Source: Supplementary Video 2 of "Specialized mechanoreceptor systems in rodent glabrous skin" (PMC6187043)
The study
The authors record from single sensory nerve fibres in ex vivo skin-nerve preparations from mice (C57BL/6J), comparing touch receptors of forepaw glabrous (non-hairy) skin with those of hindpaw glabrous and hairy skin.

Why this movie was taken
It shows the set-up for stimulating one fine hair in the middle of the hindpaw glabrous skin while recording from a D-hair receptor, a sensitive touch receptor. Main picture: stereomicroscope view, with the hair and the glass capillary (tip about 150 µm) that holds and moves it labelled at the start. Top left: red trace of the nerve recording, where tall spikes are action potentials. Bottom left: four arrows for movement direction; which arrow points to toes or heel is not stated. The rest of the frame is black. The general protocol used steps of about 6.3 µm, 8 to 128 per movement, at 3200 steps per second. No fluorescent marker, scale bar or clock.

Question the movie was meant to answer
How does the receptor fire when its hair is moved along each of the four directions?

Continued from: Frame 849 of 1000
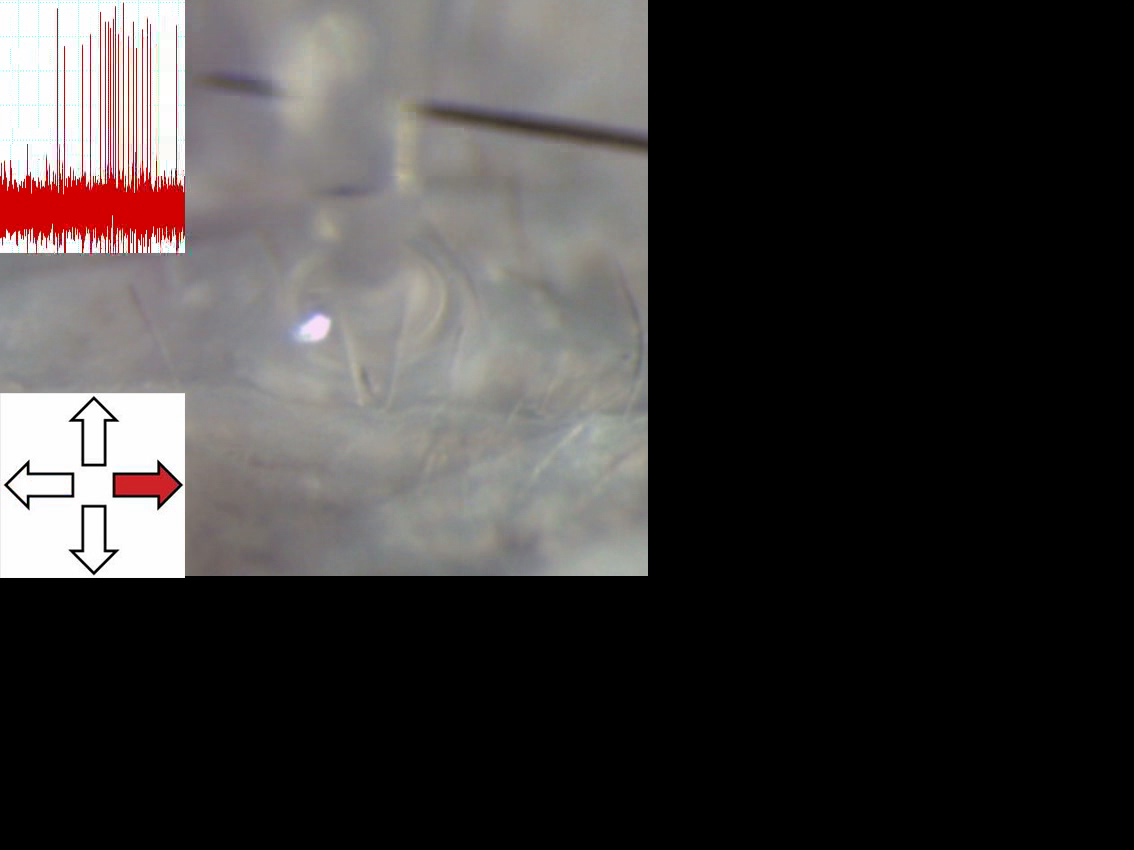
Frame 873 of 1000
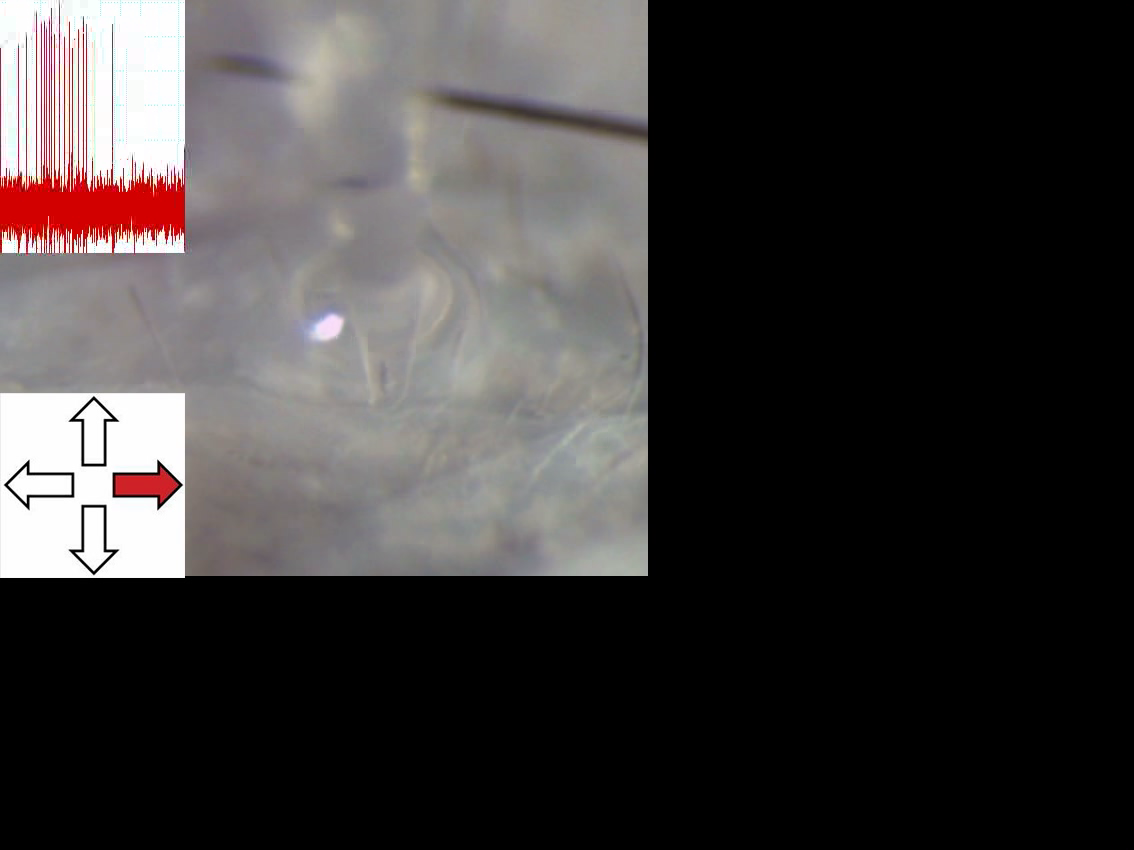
The D-hair receptor stays silent as its hair is drawn back, so the single spike at the turn did not open a train. The capillary moves slowly and steadily in the marked direction and has covered more than half of the way back, while the recording that follows that spike holds only background-sized peaks. One slightly taller peak is just entering the trace, too incomplete to call a spike.

This silence again shows that motion alone is not enough to fire the ending. The hair has lost most of the lean that accompanied the eighteen-spike train, so the follicle is probably being unloaded and its mechanically gated channels mostly stay closed. The first return in this direction was silent over the same stretch, which makes the pattern repeatable. Weak sensitivity to this direction, or fatigue after the strong train, would look the same. A train once the hair passes its starting position would favour unloading over directional insensitivity.

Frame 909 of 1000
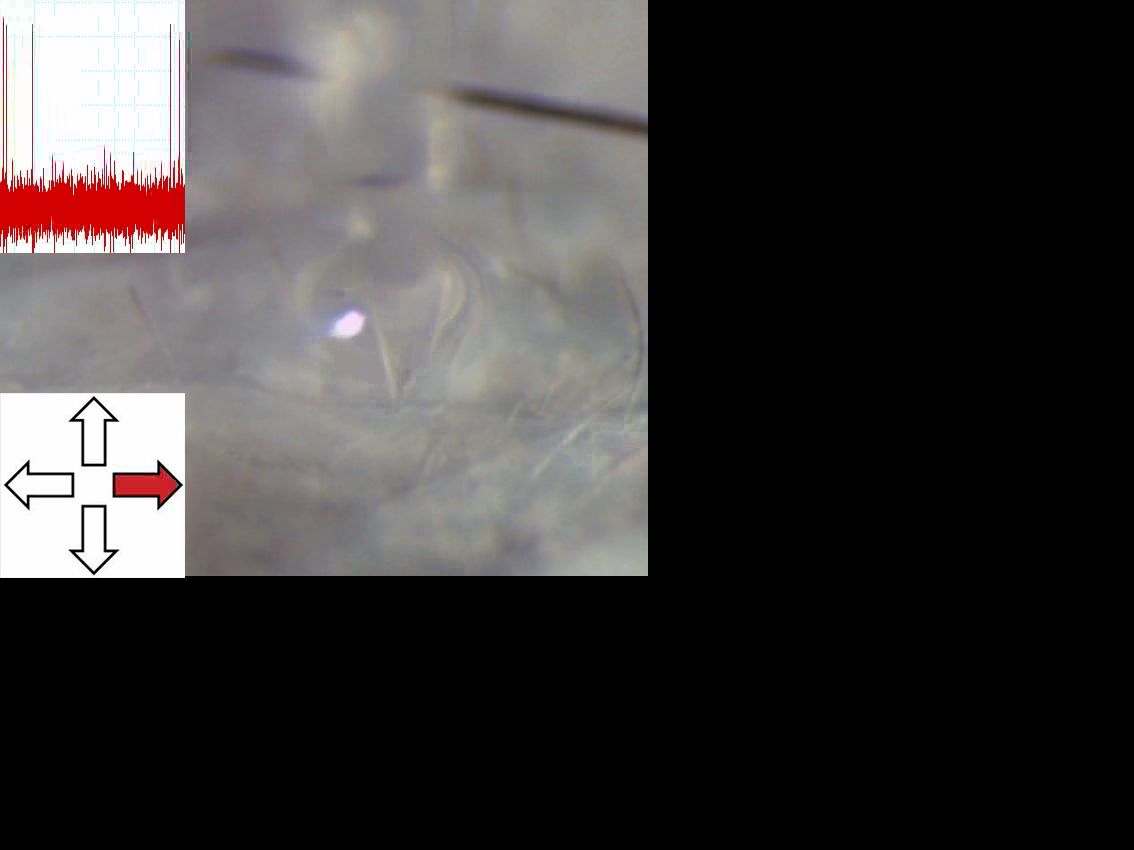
The D-hair receptor starts firing again as its hair is carried through its starting position along this axis and bent the other way: two tall spikes, of similar height to the last one, appear at the newest end of the trace after a long silence. The return comes in two stages. A small shift is followed by a hold with the marker cleared, and only background-sized peaks appear during it; the slightly taller peak noted last time was one of these. The movement then resumes much faster, and the spikes come only after the starting position is passed.

This direction can therefore excite the ending, which argues against complete insensitivity. The delay fits unloading first, with strain building again on the far side. When this direction was first tested, however, the axon stayed silent until the hair was bent farther. The capillary now moves clearly faster, so velocity sensitivity could explain the earlier reply, and fatigue had the pause in which to fade. The different position along the other axis may matter too. Whether a train follows will show how this direction compares with its opposite.

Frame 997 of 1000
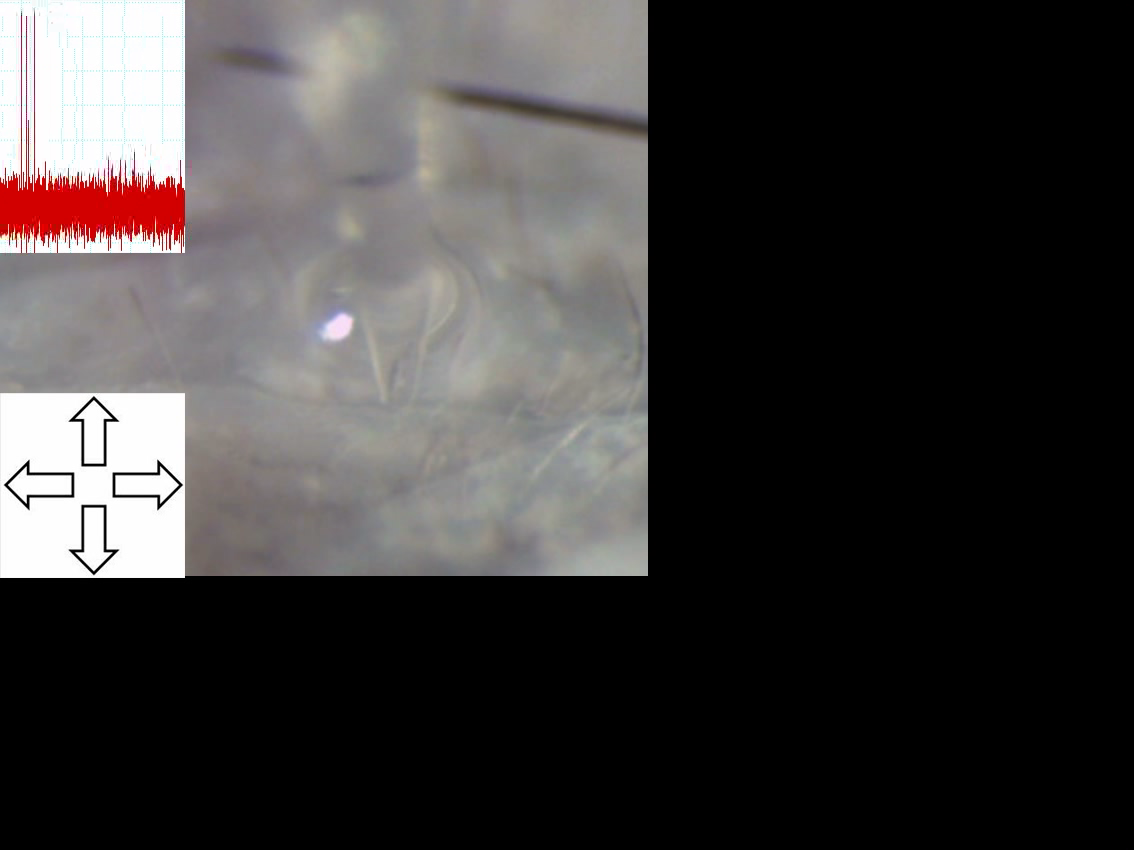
The D-hair receptor finishes the marked movement with only four tall spikes, then answers the opposite movement promptly and ends silent in a hold. The first pair grows to four before the capillary pauses and turns, so no long train develops even though this movement was fast and the hair ends bent well past its starting position. After a short gap, three tall spikes appear as the hair is carried back. The capillary covers most of that path quickly, stops near its starting position along this axis and stays still with the marker cleared, and only background-sized peaks follow. This again shows rapid adaptation: the follicle's mechanically gated channels probably close or desensitise once strain stops changing.

A shorter spike sits just after the second tall one. It could be the same axon, still partly refractory, or another fibre.

Both directions on this axis can therefore excite the ending, but the one just reversed into drove the earlier eighteen-spike train. Here it fires while merely undoing a bend, as it did on its first return, whereas returns the other way stayed silent up to the starting position. Unloading alone cannot explain that asymmetry. It suggests graded rather than exclusive directional preference, although speed and distance differ between movements.

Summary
The hair is a lever on its follicle: moving it probably strains sensory endings, opens mechanically gated channels and sends action potentials along the D-hair axon. The opening is a still, so rest could first be judged by frame 205, when the axon was silent in the capillary's steady hold. The first movement drove about twelve spikes, then three stragglers (by frame 257). Reversal stayed silent through the starting position until a late pair, and the return gave four (by 405). On the second axis, one direction gave only a lone spike (by 461), whereas its opposite drove a pair and a train of about nineteen (489–557), then about ten (by 633). Another such return, which stopped short of the starting position, evoked none (by 825). Back on the first axis, the first tested direction drove eighteen spikes (by 849), its reversal a delayed four and the next reversal three (909–997). Firing largely stopped whenever the hair stopped, so the receptor reports motion more than position.

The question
The movie answers this partly. All four directions can fire the receptor, but unequally. Left-arrow movements fired every time: about twelve and eighteen spikes when bending the hair away from its starting position (257, 849), four and three when merely returning it (405, 997). Right-arrow movements gave no train: two spikes (337) and four (905–913), all beyond the starting position, apart from one at a turn (849). Up-arrow movements gave two trains, both beginning as the glass passed its starting position (521, 625), and none when it was not reached (825). Down-arrow movements gave one spike on each of the two largest displacements (461, 709) and otherwise none. This suggests a graded preference for left and up over right and down. Unloading explains much of the silence before the starting position, but not the silence beyond it. Speed and distance were not matched and each movement was repeated only a few times, so the tuning is not quantified. Anatomical directions cannot be assigned.

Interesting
First, the up-arrow movement twice evoked one or two early spikes, then a gap, then a train that began near the starting position (489–537, 613–633). A brief release of strain followed by unloading and reloading could produce two phases, as could different endings around the follicle. The pattern is fairly clear, its cause uncertain. Matched ramps from the starting position, varying starting bend, would test this.

Second, left-arrow movement fired the axon even while undoing a bend (365–381, 937–941), whereas right-arrow returns were silent. Endings gathered on one side of the follicle could cause this: in the authors' separate stack of a labelled glabrous follicle, endings are dense along part of the circumference and sparse opposite, and in hairy skin a half-circle of D-hair endings gives a direction preference (PMC10134579). Confidence is moderate, since that stack is not this follicle. Labelling the endings of the recorded follicle after testing would decide.

Third, isolated spikes followed some movements while the hair was nearly still (249–257, 645). Slow tissue relaxation around the follicle could restimulate the ending; residual capillary motion is equally possible. Confidence is low. High-speed tracking of hair base and glass, synchronised with the recording, would decide.

